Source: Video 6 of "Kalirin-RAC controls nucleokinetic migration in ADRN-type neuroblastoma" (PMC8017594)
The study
The authors use time-lapse imaging, RNAi and inhibitors to study how cultured human neuroblastoma cells migrate, and how the position of the nucleus within the cell changes as they do so.

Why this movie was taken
It is part of the tests of ROCK, a kinase acting on actomyosin contraction. The cells are IMR-32_NM, an adrenergic-type neuroblastoma line expressing histone H2B fused to a fluorescent protein, so nuclei appear green; cell bodies are seen in grey transmitted light. Cells were grown as a spheroid and treated with a ROCK inhibitor (Y27632; 5 µM in the paper's migration assays, dose and pretreatment not stated for this movie). Top panel: the migration front of the spheroid. Bottom panel: a smaller, more magnified view, also ROCK inhibitor; it is blank by the last frame. There is no untreated control in this file. The printed clock runs from 00:00 to 20:00, read as hours:minutes (241 frames, about 5 min apart). Scale bars 50 µm, one per panel.

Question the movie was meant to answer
How do cells at the spheroid edge, and the nuclei inside them, behave over time when ROCK is inhibited?

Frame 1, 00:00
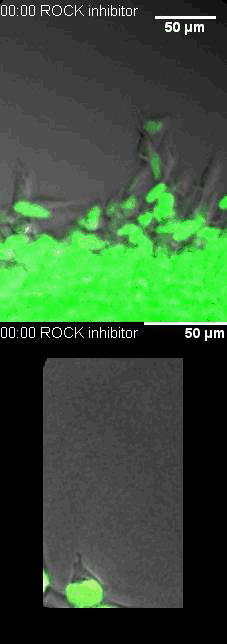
Neuroblastoma cells are leaving a packed spheroid and moving onto open substrate, and each must bring its nucleus, the largest and stiffest organelle, along behind its leading process. H2B marks chromatin, so the label reports where nuclei are and what shape they have, while transmitted light shows the cell bodies and processes. In migrating cells generally, Rac- and Arp2/3-driven actin assembly pushes the front forward. ROCK promotes myosin II contraction by raising myosin light chain phosphorylation, which helps retract the rear, tension adhesions and, in many cells, move the nucleus. Inhibiting ROCK therefore tests whether protrusion can continue while nuclear advance falters, although without a control this file cannot show how far any behaviour departs from normal.

Emigration is already under way at clock zero. The spheroid's nuclei are too crowded to resolve, but separate nuclei lie along its edge, and two sit in a slender outgrowth, the farther roughly 90 µm out. Thin processes reach beyond many of the edge nuclei. Several nuclei are elongated, probably from cell polarity or crowding, though overlap could exaggerate this. In the magnified view, a rounded nucleus lies at the base of a short, tapered protrusion, so the front is already ahead of the nucleus. How much of this preceded the drug is unknown.

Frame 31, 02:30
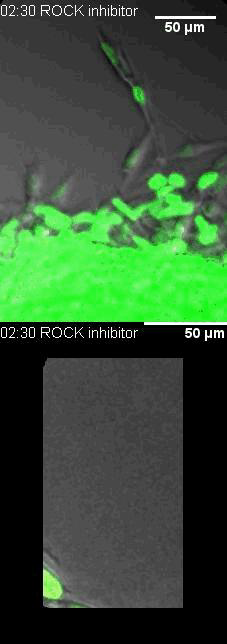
Neuroblastoma cells keep bringing their nuclei outward under ROCK inhibitor, so the faltering nuclear advance raised earlier is not evident here. The leading pair, apparently the same two nuclei, moves about 60-70 µm farther out in 2.5 h. The rear nucleus advances mainly between 00:25 and 02:05, then nearly stalls while the leader creeps on, widening their spacing to roughly 40 µm. Both nuclei are rounder mid-interval and become slender as their cells straighten, probably because the cytoskeleton squeezes or stretches them.

Thin processes still link the pair to cells nearer the spheroid. Weak rear retraction could leave such tails, but they may instead belong to follower cells. Residual ROCK activity, other myosin-activating kinases or microtubule motors could be moving the nuclei. Dimmer nuclei also emerge behind the pair in elongated cells.

In the magnified view, the protrusion flattens away after 00:50 and its nucleus slides sideways along the edge, so extending a process did not commit this cell to migrating outward.

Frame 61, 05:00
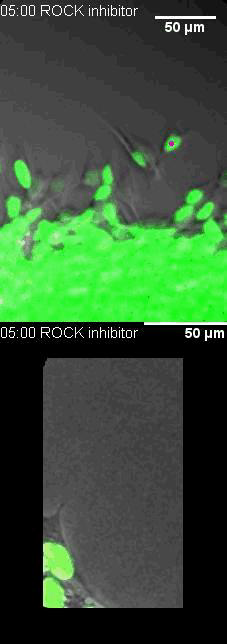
Neuroblastoma cells lose the outward lead they had gained, so the earlier reading that nuclear advance does not falter held only for the first 2.5 h. The rear nucleus of the pair slips back about 40 µm by 02:55 and another 15-20 µm by 03:30, where it receives an added tracking dot. The leader rounds up around 03:20-03:45, then returns some 75 µm toward the spheroid by 04:10, about 35 µm of it in one 5-min step.

The falling leader passes a dim cell that stays stretched along the outgrowth and shortens only at 04:05-04:10, so the leader's own hold failed before the strand's. Such fast return suggests lost front adhesion and recoil of a stretched cell. Residual myosin activity or dynein could also pull the nucleus back, so reversal does not require full ROCK activity. At 05:00 the leader's nucleus trails a thin process still pointing outward.

The dotted nucleus reverses once more, advancing nearly 20 µm after 04:10 while the nuclei behind it fall back. In the magnified view, a nucleus moves outward from 03:45 to 04:35 behind new fine protrusions, and another appears behind it.

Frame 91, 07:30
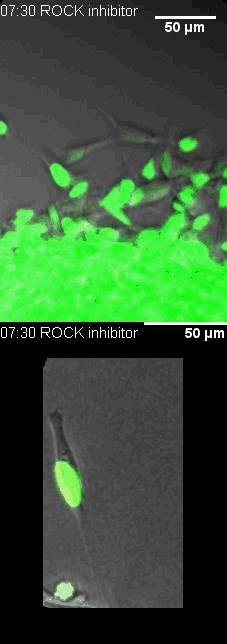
The magnified neuroblastoma cell now separates protrusion from nuclear transport. Its leading process lengthens mainly until 05:50, then its tip almost stalls while the nucleus catches up. The slender nucleus travels about 33 µm, with two bursts of roughly 12 µm within 25 min each (05:00-05:25 and 06:15-06:40) and slow creep around them. Under ROCK inhibitor, a nucleus can therefore still be moved forward in steps, probably by residual myosin or microtubule motors. A thin tail persists behind it, consistent with weak rear retraction. A rounded, lumpy nucleus left at the edge may belong to a dying cell.

At the wider front, another outward excursion fails: the farthest nucleus in the outgrowth peaks at 06:15, then slides about 50 µm back along its strand by 06:35. It passes a cell with a dim nucleus, which keeps the tip and later lies sideways, so one cell withdraws while its neighbour stays attached. The dotted nucleus turns back too and overlaps another bright nucleus from 05:55, making one lobed shape until the two part by 06:40; this is crossing, not division. More cells have nonetheless left the packed edge, forming a loose, interconnected belt.

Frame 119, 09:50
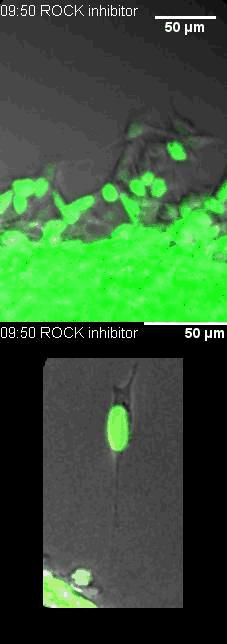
The magnified neuroblastoma cell renews its leading process as its nucleus catches up. Until 07:55 tip and nucleus barely move; by 08:15 the nucleus has jumped roughly 13 µm while the front broadens and forks, and the cell then creeps on behind the sidewise branch. Its net advance is about 20 µm relative to the rounded nucleus at the edge, because the spheroid edge and that nucleus shift too. Forked protrusions often follow ROCK inhibition in other cells, perhaps because weaker contractility fails to suppress competing fronts. The tail remains but is visible over a shorter length, so it may be slowly retracting or thinning.

At the wider front, advance is again not held: the outermost dim cell gains roughly 25 µm by 08:40, then loses about as much by 09:25, while many bright nuclei gather near the spheroid. A bright nucleus still moves outward about 15 µm after 09:25. One spindle-shaped cell rounds up by 08:30 and stays round until about 09:40 with no visible division, so detachment or death fits better than mitosis, though a brighter nucleus crossing it hides its chromatin.

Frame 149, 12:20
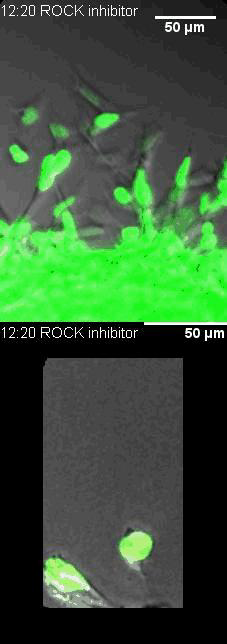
The magnified neuroblastoma cell loses its advance in two different ways. Its nucleus moves about 11 µm forward by 10:40, then slides roughly 26 µm back by 11:05 while a leading process still runs ahead of it, so the nucleus shuttles inside a cell probably still attached in front. It recovers some 22 µm by 11:55. The same cell then snaps back: its nucleus drops about 37 µm in the 5 min after 12:05, and by 12:20 the cell has rounded up roughly 55 µm back, with no long process ahead. It sits close to where its tail ended, suggesting that the front detached and the stretched cell recoiled onto its rear anchor. Residual myosin could power both reversals; elastic tension could add to the second. The earlier idea that the tail was slowly retracting now looks doubtful, since it was thicker and well anchored at 11:55. The lumpy nucleus at the edge breaks into granules from about 10:55, supporting cell death.

At the wider front, cells spread into a deeper, looser belt. One leading nucleus gains about 30 µm by 10:40, holds, then drifts sideways; neighbours advance until 11:55, and some probably fall back.

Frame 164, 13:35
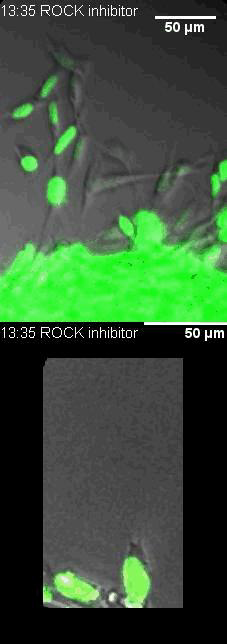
The magnified neuroblastoma cell re-spreads after its recoil, but its nucleus keeps moving backward. An outward process re-forms by 12:30 and the nucleus becomes oval, so the rounding was reversible. The nucleus retreats about 8 µm by 12:45, partly with the spheroid edge, and pauses while the process lengthens modestly. By 13:35 nucleus and process tip shift back together, about 7 µm in the last 5 min while the neighbouring nucleus barely moves, so a polarized front is not enough to carry this nucleus outward. Rear tension from residual myosin could outweigh a weakly anchored front. The smooth nucleus beside it belongs to a second cell that was already moving in along the edge, not to the granular one. The granular body slipped out below by 12:20, and a rounded, refractile body that reappears under the cell's rear is probably the same, so death remains likely.

At the wider front, the outermost dim cell advances roughly 25 µm, mostly after 12:45. Bright nuclei behind it crowd together around 13:00, then spread into a looser file, perhaps guided by neighbours' processes. Meanwhile, a slender nucleus returns to the edge by 13:10, and a bright nuclear column sinks into a rounded mass as dim cells stretch sideways beyond it.

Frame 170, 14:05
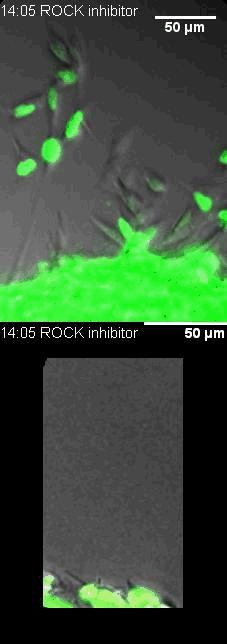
The magnified neuroblastoma cell loses its polarity again under ROCK inhibitor: its leading process disappears and the front of its nucleus drops about 10 µm by 13:40 while the neighbouring nucleus barely moves. It appears rounded by 13:45, then stays at the edge, partly out of view. This abrupt step favours detachment at the front and recoil over edge movement alone; residual myosin could add to the pull.

At the wider front, a large rear nucleus does the opposite, advancing roughly 30 µm, mostly from 13:45 to 14:00, and closing on the file ahead. Thin processes trail behind it, so weak rear retraction need not prevent nuclear transport.

Two dim cells stay stretched end to end, parallel to the edge, until 14:00. By 14:05 the strand is gone and two short cells, presumably the same ones, lie closer to its opposite end from the bright nucleus, probably because the strand lost its hold there and recoiled. The rounded nuclear mass reopens into two limbs; one then shortens.

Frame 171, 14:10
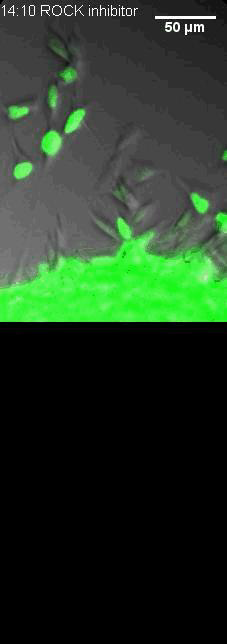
Neuroblastoma cells at the wider front keep moving their nuclei independently under ROCK inhibitor. The large rear nucleus gains another 6 µm or so outward in 5 min, closing on the elongated nucleus ahead, which itself advances only about 3 µm. This extends its earlier run, so nuclear transport is still working in that cell, probably through residual myosin or microtubule motors. Meanwhile, the nucleus beside it slips back about 3 µm, and another shifts roughly 5 µm sideways, away from the file, becoming more uneven in outline. These opposing directions argue against movement of the whole field, though single 5-min steps this small do not establish lasting reversals.

At the spheroid edge, one limb of the nuclear mass now resolves as a separate, spindle-shaped nucleus, suggesting that its cell is loosening from the others, although reduced overlap could look the same.

The magnified clip has ended, so its blank panel says nothing about that cell's fate; its last visible state is rounded and back at the edge.

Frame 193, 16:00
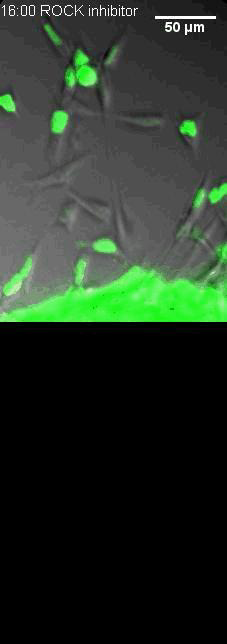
Neuroblastoma cells again transport nuclei rapidly outward under ROCK inhibitor, in different rhythms. One bright nucleus stays almost in place behind a long leading process, becoming notched by 14:45, then jumps roughly 30 µm by 15:05 and continues outward, ending about 60 µm beyond its starting position. The pause and burst suggest that tension builds before nuclear release. In migrating olfactory interneurons, extending the leading process raises membrane tension, and the resulting calcium influx activates myosin II behind the nucleus (PMC11790904); such a route, or microtubule motors, could supply the force here. A slender nucleus near it instead advances fairly steadily, about 40-45 µm after 14:45.

The large rear nucleus and its elongated neighbour overlap by 15:05. One then advances about 30 µm while the other stays, but which is which is uncertain.

The spindle nucleus thought to be loosening merges back into the mass by 14:30, so that separation was transient. Nuclei emerge there later, partly because the spheroid edge recedes about 20-25 µm. A long dim strand spanning the gap at 15:40 is shorter by 16:00, probably through another lost attachment.

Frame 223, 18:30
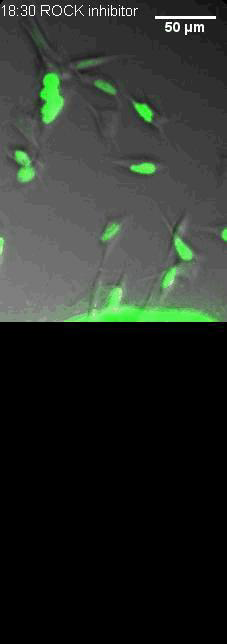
Neuroblastoma cells still deliver nuclei outward in bursts under ROCK inhibitor, and one nucleus deforms strikingly on the way. It stretches to roughly 30 µm by 17:40, then becomes compact within 5 min as it jumps about 23 µm, and is about 60 µm farther by 18:05, where it stays. Strong pulling ahead of a held rear, followed by sudden release, could explain this; residual myosin or microtubule motors may supply the force. A neighbour instead travels nearly 60 µm sideways between 16:50 and 17:45, then recovers about 25 µm by 18:30, so polarity remains unstable.

In the outer group, a brighter and a dimmer nucleus overlap at 16:50 and have apparently traded places by 17:15: the brighter joins the group while the dimmer heads back toward the spheroid. Cells may be using each other's processes as tracks in both directions. The group later packs into a nuclear column.

The spheroid edge recedes another 25 µm or so while the outer group holds position, which argues against whole-field drift and means distance from the edge overstates true advance.

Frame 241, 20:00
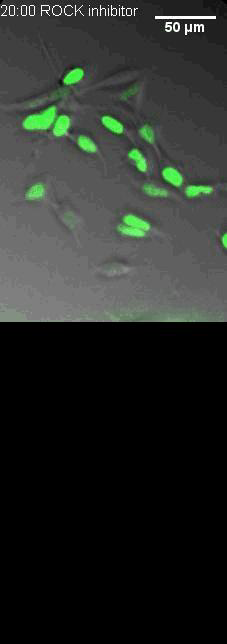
Neuroblastoma cells at the outer front turn back under ROCK inhibitor while others catch up. A bright nucleus and a dimmer follower slide spheroidward along an apparently shared strand, both slender at 19:00; the bright one covers roughly 55 µm by 19:30, then slows. The nuclear column loosens, and its outermost nucleus travels some 60 µm obliquely, about 45 µm of it back toward the spheroid. Meanwhile, rear nuclei advance about 15-25 µm before slowing, so the groups converge into a loose arc, though the spheroid still recedes almost out of view.

One nucleus shuttles sideways: it stretches into a rod, travels nearly 40 µm by 19:00, becomes compact, then returns almost as far by 19:45 as its leading process switches sides. Unstable polarity, with residual myosin or microtubule motors, could drive this. Another nucleus enters along the outer front, moving about 50 µm in 30 min.

After 20 h nuclei still move quickly, but outward persistence is poor. Without a control, ROCK's contribution remains unresolved.

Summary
Migrating neuroblastoma cells extend a leading process and then bring the nucleus forward; front adhesion, rear anchorage and cytoskeletal force together decide whether the advance lasts. Under ROCK inhibitor, cells are already leaving the spheroid at 00:00. A leading pair of nuclei advances 60-70 µm by 02:30, but both fall back by 04:10, and the rear one then turns outward again. In the magnified cell, the nucleus follows its process about 33 µm, with two bursts, between 05:00 and 07:30, trailing a thin tail. It slides back about 26 µm at 10:40-11:05 while a process still runs ahead, recovers, then recoils some 55 µm, mostly in 5 min after 12:05, and is rounded near the edge by 12:20. It re-spreads, then loses its process again by 13:45, before the clip ends. At the wider front, a crowded fringe becomes a loose, interconnected belt. Nuclei still move in bursts to the end, with outward runs, sideways trips and returns, while the spheroid edge recedes from about 12:30. Residual myosin or microtubule motors may power these movements; neither was measured.

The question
Partly answered. With ROCK inhibited, edge cells still protrude, leave the spheroid and move their nuclei for 20 h, but outward progress is uneven and often reversed. Nuclei lag behind long processes, catch up in steps, and sometimes slip back, either inside an extended cell (10:40-11:05) or with whole-cell recoil (12:05-12:20, and 13:35-13:45). The frames at 00:00 and 07:30 show process and nucleus before and after advance; 13:35 shows the re-spread cell back at the edge; 20:00 shows the dispersed front. This file has no untreated control. In the study's untreated two-dimensional movie, IMR-32_NM nuclei also pause, step and turn, so these alone do not show ROCK inhibition. In its side-by-side migration movie, untreated cells leave as shorter, mostly separate cells, whereas ROCK-inhibited cells form long, joined strands. Whether inhibition increases the nuclear reversals or recoil remains unmeasured.

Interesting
First, the magnified cell's nucleus shuttled while a process still ran ahead of it, so nuclear transport can uncouple from protrusion. Opposing forces, perhaps residual myosin and dynein, may compete for it. In olfactory interneurons, stretch of the leading process triggers calcium entry and rear myosin II activation (PMC11790904), a route that might survive ROCK inhibition. I am confident of the slide, not the mechanism; inhibiting each motor while imaging myosin and microtubules would test it.

Second, migrating cells seem to share strands: retreating nuclei slid past neighbours that stayed stretched (03:45-04:05 and 06:15-06:35), two nuclei apparently traded places at 16:50-17:15, and a pair slid spheroidward along one strand after 19:00. Neighbours' processes may act as two-way tracks, and may recoil when a hold fails, as around 14:05. Confidence is moderate, because overlap hides membranes. Mosaic membrane labels and laser cutting of strands would test both ideas.

Third, the spheroid edge recedes about 65 µm between 12:30 and 18:30, almost leaving view by 20:00, while emigrated cells remain. Cell loss, compaction or loosened attachment could explain this. The recession is clear relative to the outer cells, but its cause is unknown; substrate beads, whole-spheroid imaging and untreated controls would separate these.

